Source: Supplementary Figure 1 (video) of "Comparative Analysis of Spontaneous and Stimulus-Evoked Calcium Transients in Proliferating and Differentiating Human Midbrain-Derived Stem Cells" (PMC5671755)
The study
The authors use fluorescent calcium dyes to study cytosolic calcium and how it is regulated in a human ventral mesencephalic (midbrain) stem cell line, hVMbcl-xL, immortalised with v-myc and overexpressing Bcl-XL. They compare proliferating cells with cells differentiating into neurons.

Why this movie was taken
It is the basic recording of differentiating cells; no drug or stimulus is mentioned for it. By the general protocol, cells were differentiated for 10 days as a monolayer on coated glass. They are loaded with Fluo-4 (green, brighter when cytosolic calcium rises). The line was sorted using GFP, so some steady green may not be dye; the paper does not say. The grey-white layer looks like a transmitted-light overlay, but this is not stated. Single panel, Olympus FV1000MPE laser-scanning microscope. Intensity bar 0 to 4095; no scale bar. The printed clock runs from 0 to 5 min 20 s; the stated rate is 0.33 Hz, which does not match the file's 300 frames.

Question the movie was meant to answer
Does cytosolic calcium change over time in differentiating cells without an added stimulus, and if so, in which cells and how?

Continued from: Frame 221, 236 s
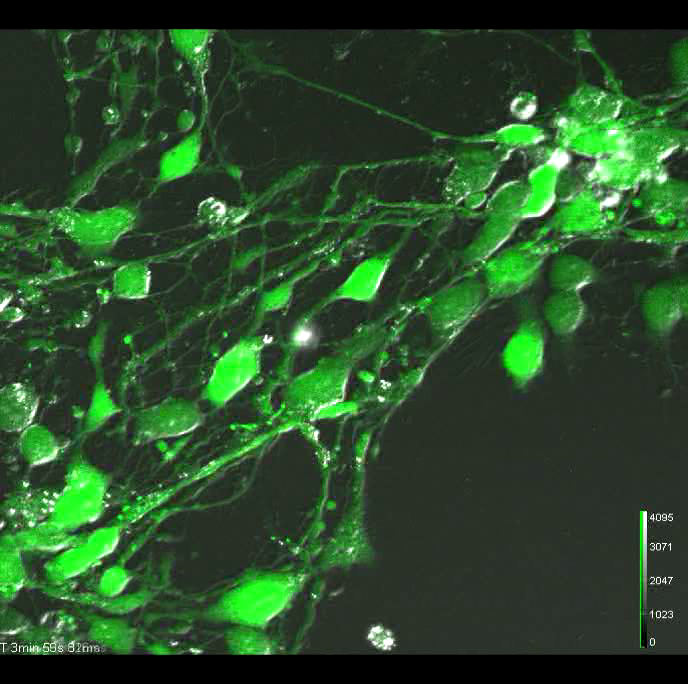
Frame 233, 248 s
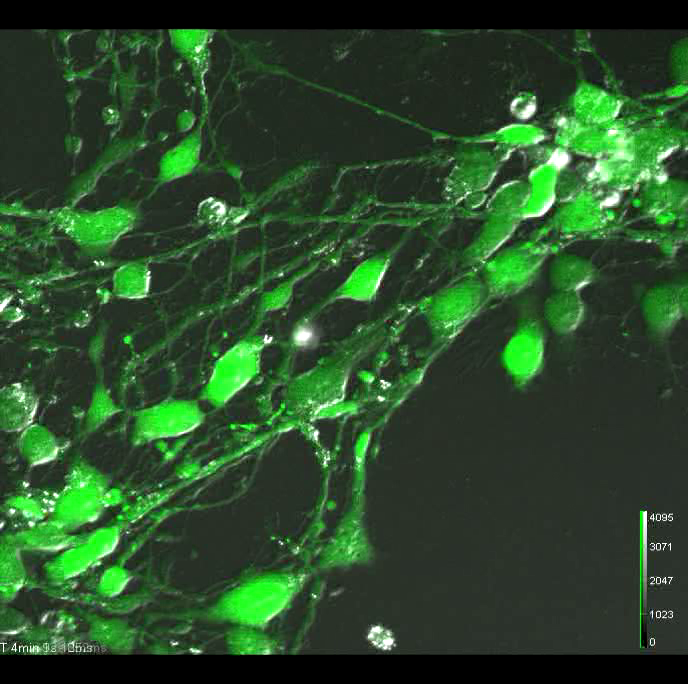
The oval soma beside the fork is firing its second calcium rise of the recording, as an accelerating climb. It leaves its resting level at about 3 min 59 s on the printed clock, gains slowly for two or three scans and then faster, and is strongly raised by 4 min 9 s. Its first rise, near 80 to 94 s, had the same shape. Such acceleration suggests positive feedback, as when leaking or entering calcium triggers more release from stores or opens more voltage-gated channels. The second oval soma next to it had risen first, at about 3 min 43 s to 3 min 53 s, and is still high; the pair also fired within half a minute of each other earlier, but in the opposite order, so coupling is possible and not shown.

The triangular-footed cell starts another transient. Its upper swelling brightens from about 4 min 2 s, and the stalk and foot begin to follow by the end, so the swelling-to-foot order holds again.

A rounded soma at the sheet's margin near the dense cluster and another at the top of the cluster rise late, and the two small swellings on the lower neurite bundle fire together again. The isolated soma stays high, whereas the small triangular soma is largely down within about 10 s. Similar rises thus end at very different rates, probably reflecting different durations of calcium entry or release as well as clearance.

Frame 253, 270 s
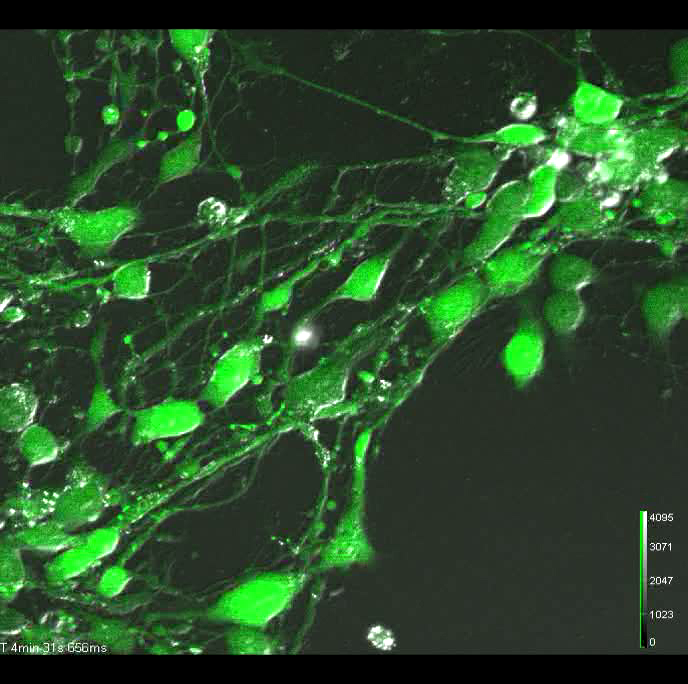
Calcium activity returns to the linked structures beside the dense cluster, this time with the round body first. The round body flashes by 4 min 25 s on the printed clock; the small spindle-shaped soma starts to rise at about 4 min 28 s, and by 4 min 32 s it and the neurite running toward the cluster are bright. At 2 min 26 s the neurite and spindle-shaped soma led and the round body came last, so either end seems able to start the activity. Repeated pairing favours a stable contact or one branched cell over chance, with calcium probably relayed along the neurite over seconds.

At the upper left, a small round body and a row of neurite beads light up together by 4 min 28 s. At least some of these beads are therefore live varicosities able to regulate calcium, rather than degenerating fragments.

The soma at the top of the cluster rises strongly and stays high, and the isolated soma also remains high. The granular soma returns towards rest some 40 s after onset, while the oval soma beside the fork stays high and its neighbour fades only slightly. The triangular foot, raised by 4 min 16 s, is still above its starting level.

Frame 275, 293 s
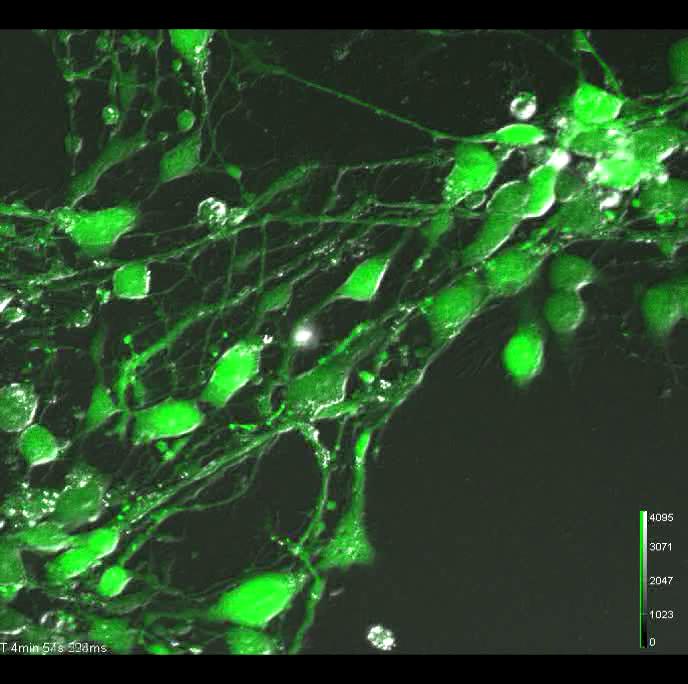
Several structures that have fired before load calcium again as the linked pair beside the dense cluster clears it. The round body, the neurite and the small spindle-shaped soma are close to rest by about 4 min 47 s on the printed clock. The small round body and neurite beads at the upper left have also dimmed, and that reversal strengthens the case that at least some beads are live varicosities.

The rounded, granular soma at the cluster's edge, which fired about 140 s ago, climbs gradually from about 4 min 41 s and is strongly raised by 4 min 54 s; such a ramp suits store release or sustained entry. A soma inside the cluster has already risen and stays high, and the processes above it brighten from about 4 min 51 s.

The thin branched process by the large polygonal soma lights up in its upper branches at about 4 min 51 s, then farther down about 3 s later. The soma was already high, so again this process did not trigger it. The forked end of the long bent process brightens only at the end, too late to show direction.

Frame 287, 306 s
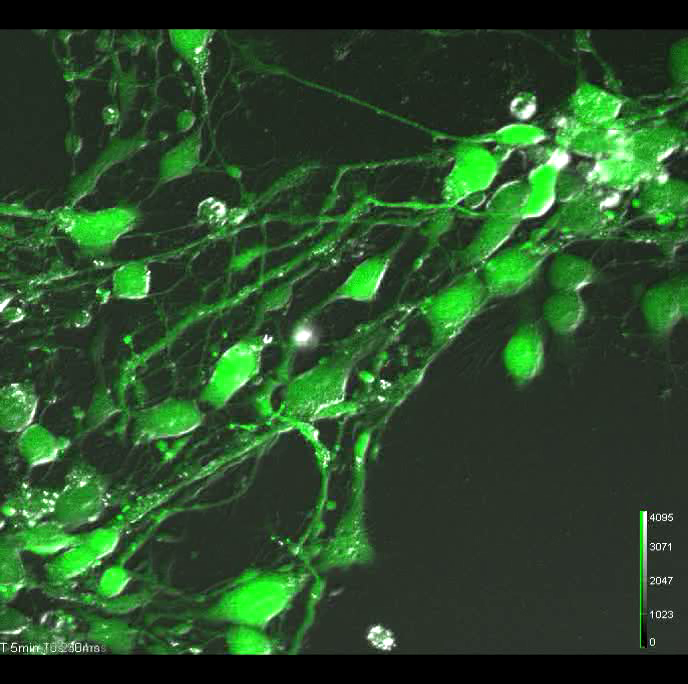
The long bent process appears to carry a third calcium wave, this time in the reverse direction. Its forked end is already bright at 4 min 54 s on the printed clock. The front passes the middle stretch at about 5 min 1 s and reaches the bend and the stretch toward the dense cluster by 5 min 4 s to 5 min 7 s, as the fork dims. The signal is weaker than before, so fewer stores may have refilled. If this is the same process that carried both earlier waves, it has more than one starting site: near the bend, on the cluster side, and now at the fork. A process able to spread calcium both ways fits regenerative store release, each site recruiting its neighbour, though entry is not excluded.

The small elongated body beside the process rises as the wave passes, perhaps by coupling. The rise in the branched process by the large polygonal soma also moves on: the curved process brightens from about 4 min 57 s and its upper end, under the broad polygonal soma, is strong by 5 min 7 s, while that soma has barely changed. Calcium is again climbing toward the soma rather than leaving it.

The oval soma beside the fork recovers, the processes above the cluster fade, and the granular soma at the cluster's edge stays high.

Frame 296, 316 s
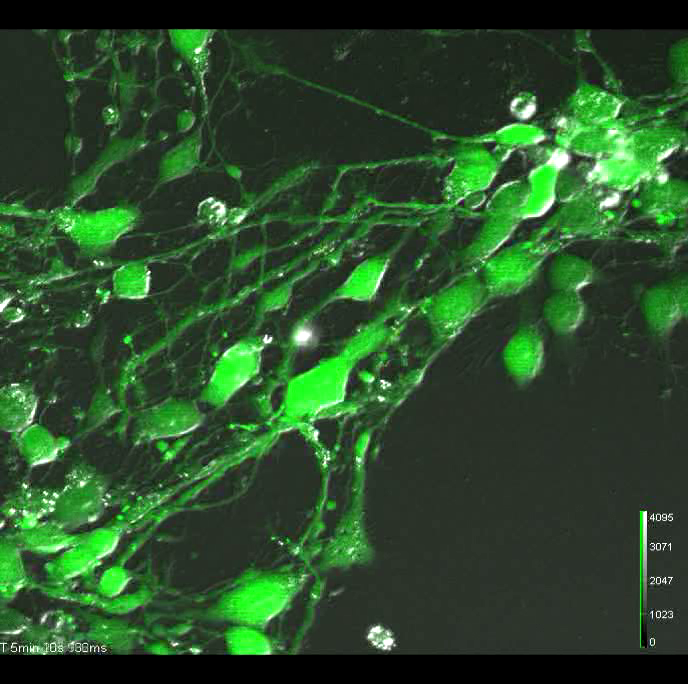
The broad polygonal soma fires its second large calcium transient, and this time a process leads. The curved process below it is bright from about 5 min 4 s on the printed clock; the soma begins to rise at about 5 min 10 s and reaches full signal by 5 min 13 s, its thick upper process rising with it or just after, while the curved process fades. The rise reached the curved process from the branched process farther down, so calcium or depolarisation arriving at the junction may have brought the soma to threshold. In the first event the soma fired before any rise arrived from below, so it does not need this input.

The process on the other side of the junction brightens with the soma, and the branched process flashes once more at 5 min 10 s. The long bent process dims along its whole length, its cluster-side stretch among the last to fade, which supports a reversed third wave. The granular soma at the cluster's edge starts to decline. The flat body at the lower left fires 3 to 6 s after its thin process, the order it showed at the start, and a soma at the lower edge keeps rising.

To the end, these unstimulated cells show recurrent, locally ordered but unsynchronised calcium activity; its source remains untested.

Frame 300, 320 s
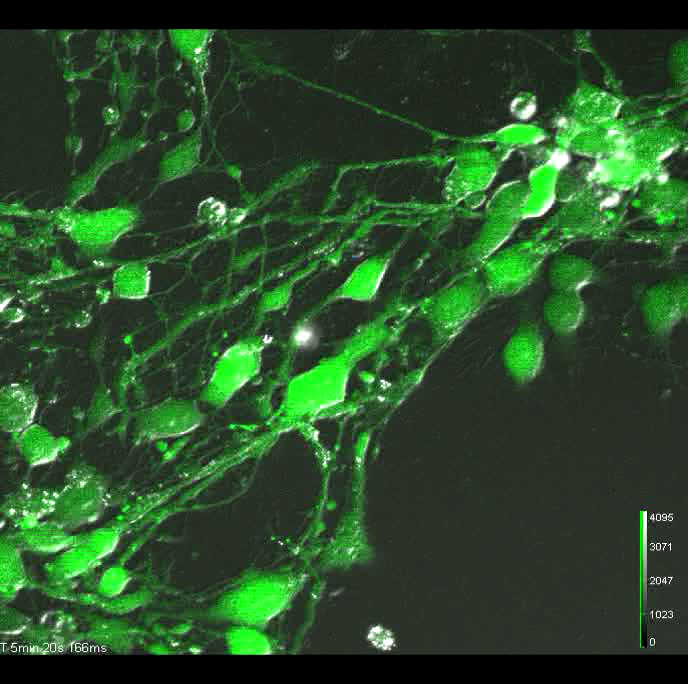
The broad polygonal soma still holds its calcium load as the recording ends, while the curved process below it is nearly at rest. Its Fluo-4 signal remains strong at 5 min 20 s on the printed clock, about 7 s after it reached full signal. The thick upper process is only slightly dimmer. The soma also cleared last in its first transient, which is consistent with slower emptying of a larger volume, though continuing release or entry could also sustain it.

The long bent process keeps dimming after the third wave, its cluster-side stretch included. As it does, the parallel neurite and the small spindle-shaped soma light up in the last two scans; they also followed the first two waves, which makes coupling more likely, although they have fired without a wave too. A soma at the left edge starts another rise, and one at the lower edge stays high.

Somata that never fired now look brighter than at the start, by roughly 15 to 50%, while the cell-free background has hardly changed. Resting calcium may have crept up, but dye maturation or focus could do the same. The last three frames are one scan, so their stillness says nothing, and the polygonal soma's full recovery is not recorded.

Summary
Differentiating human midbrain precursors raise and clear cytosolic calcium repeatedly without any added stimulus described. Calcium probably enters through channels or leaves the ER, and pumps then restore it, but none of these was tested. At 0 s most somata share a moderate Fluo-4 signal. Activity then builds: the raised share of all tissue that ever responds averages about 4% in the first minute and about 24% between 194 and 255 s, and never exceeds about 30% at once. A process at the lower left carries calcium into the elongated cell at 37–49 s and back out at 68–84 s and 168–174 s. The long bent process carries waves toward its fork at about 94–110 s and 181–194 s, and apparently away from it at 294–307 s. The triangular-footed cell fires repeatedly, from its neurite and upper swelling toward the foot. The broad polygonal soma jumps at 207 s, recovers over about 30 s, and fires again at 310–313 s. An isolated soma climbs from about 223 s and stays high to about 300 s. Thin processes usually clear before somata. Activity is recurrent and locally ordered, never culture-wide.

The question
Yes: cytosolic calcium changes without an added stimulus, and for its occurrence the movie answers clearly. Comparing 0, 126, 206, 248 and 320 s shows different somata brightening and dimming; a dye-loading difference or steady GFP could not do this. Changes occur in many spindle-shaped, oval and polygonal somata, in neurites and in at least some varicosities, as brief flashes, slower sustained rises and travelling waves. Lack of synchrony fits other young human cultures: stem-cell-derived networks were mainly asynchronous before three weeks (PMC5845705). The answer is partial for "which cells" and "how": no identity marker separates neurons from glia or precursors, no blockers identify the source, and scans 3.2 s apart miss fast spikes. The brightest somata fill the display range, so their peaks, and any rise in the compact bright cells, are hidden. Quiet somata also brighten slowly, and activity grows with time, so effects of laser illumination are not excluded. Bcl-XL, overexpressed in this line, has been reported both to sensitise and to inhibit IP3 receptors (PMC13651792), so this activity may not match that of unmodified precursors.

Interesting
First, several paths seem able to carry calcium in both directions: the process to the elongated cell, the curved process under the broad polygonal soma (downward at 87–100 s, upward at 213–220 s and 291–307 s) and the long bent process. A fixed pacemaker site is therefore unlikely. Confidence is fairly high for the first, moderate for the others, because overlapping neurites could mimic one process. Faster line scans with single-cell dye filling, and ER-store or calcium-channel block, would test this.

Second, the broad polygonal soma climbs slowly for about 30 s, then jumps within one scan at 207 s; its second jump follows a rise arriving through the curved process. This could be a threshold for regenerative release or channel opening. Confidence is moderate for the shape, low for the mechanism; patch recording with faster imaging, then IP3- and ryanodine-receptor block, could separate the two.

Third, the round body, parallel neurite and small spindle-shaped soma by the cluster fire as a group again and again, but the neurite leads at 103, 145 and 207 s and the round body at 265 s. This suggests a stable contact or one branched cell that can be started from either end. Confidence is moderate for the grouping, low for the coupling; dye transfer, gap-junction or purinergic block, and local uncaging of calcium would test it.

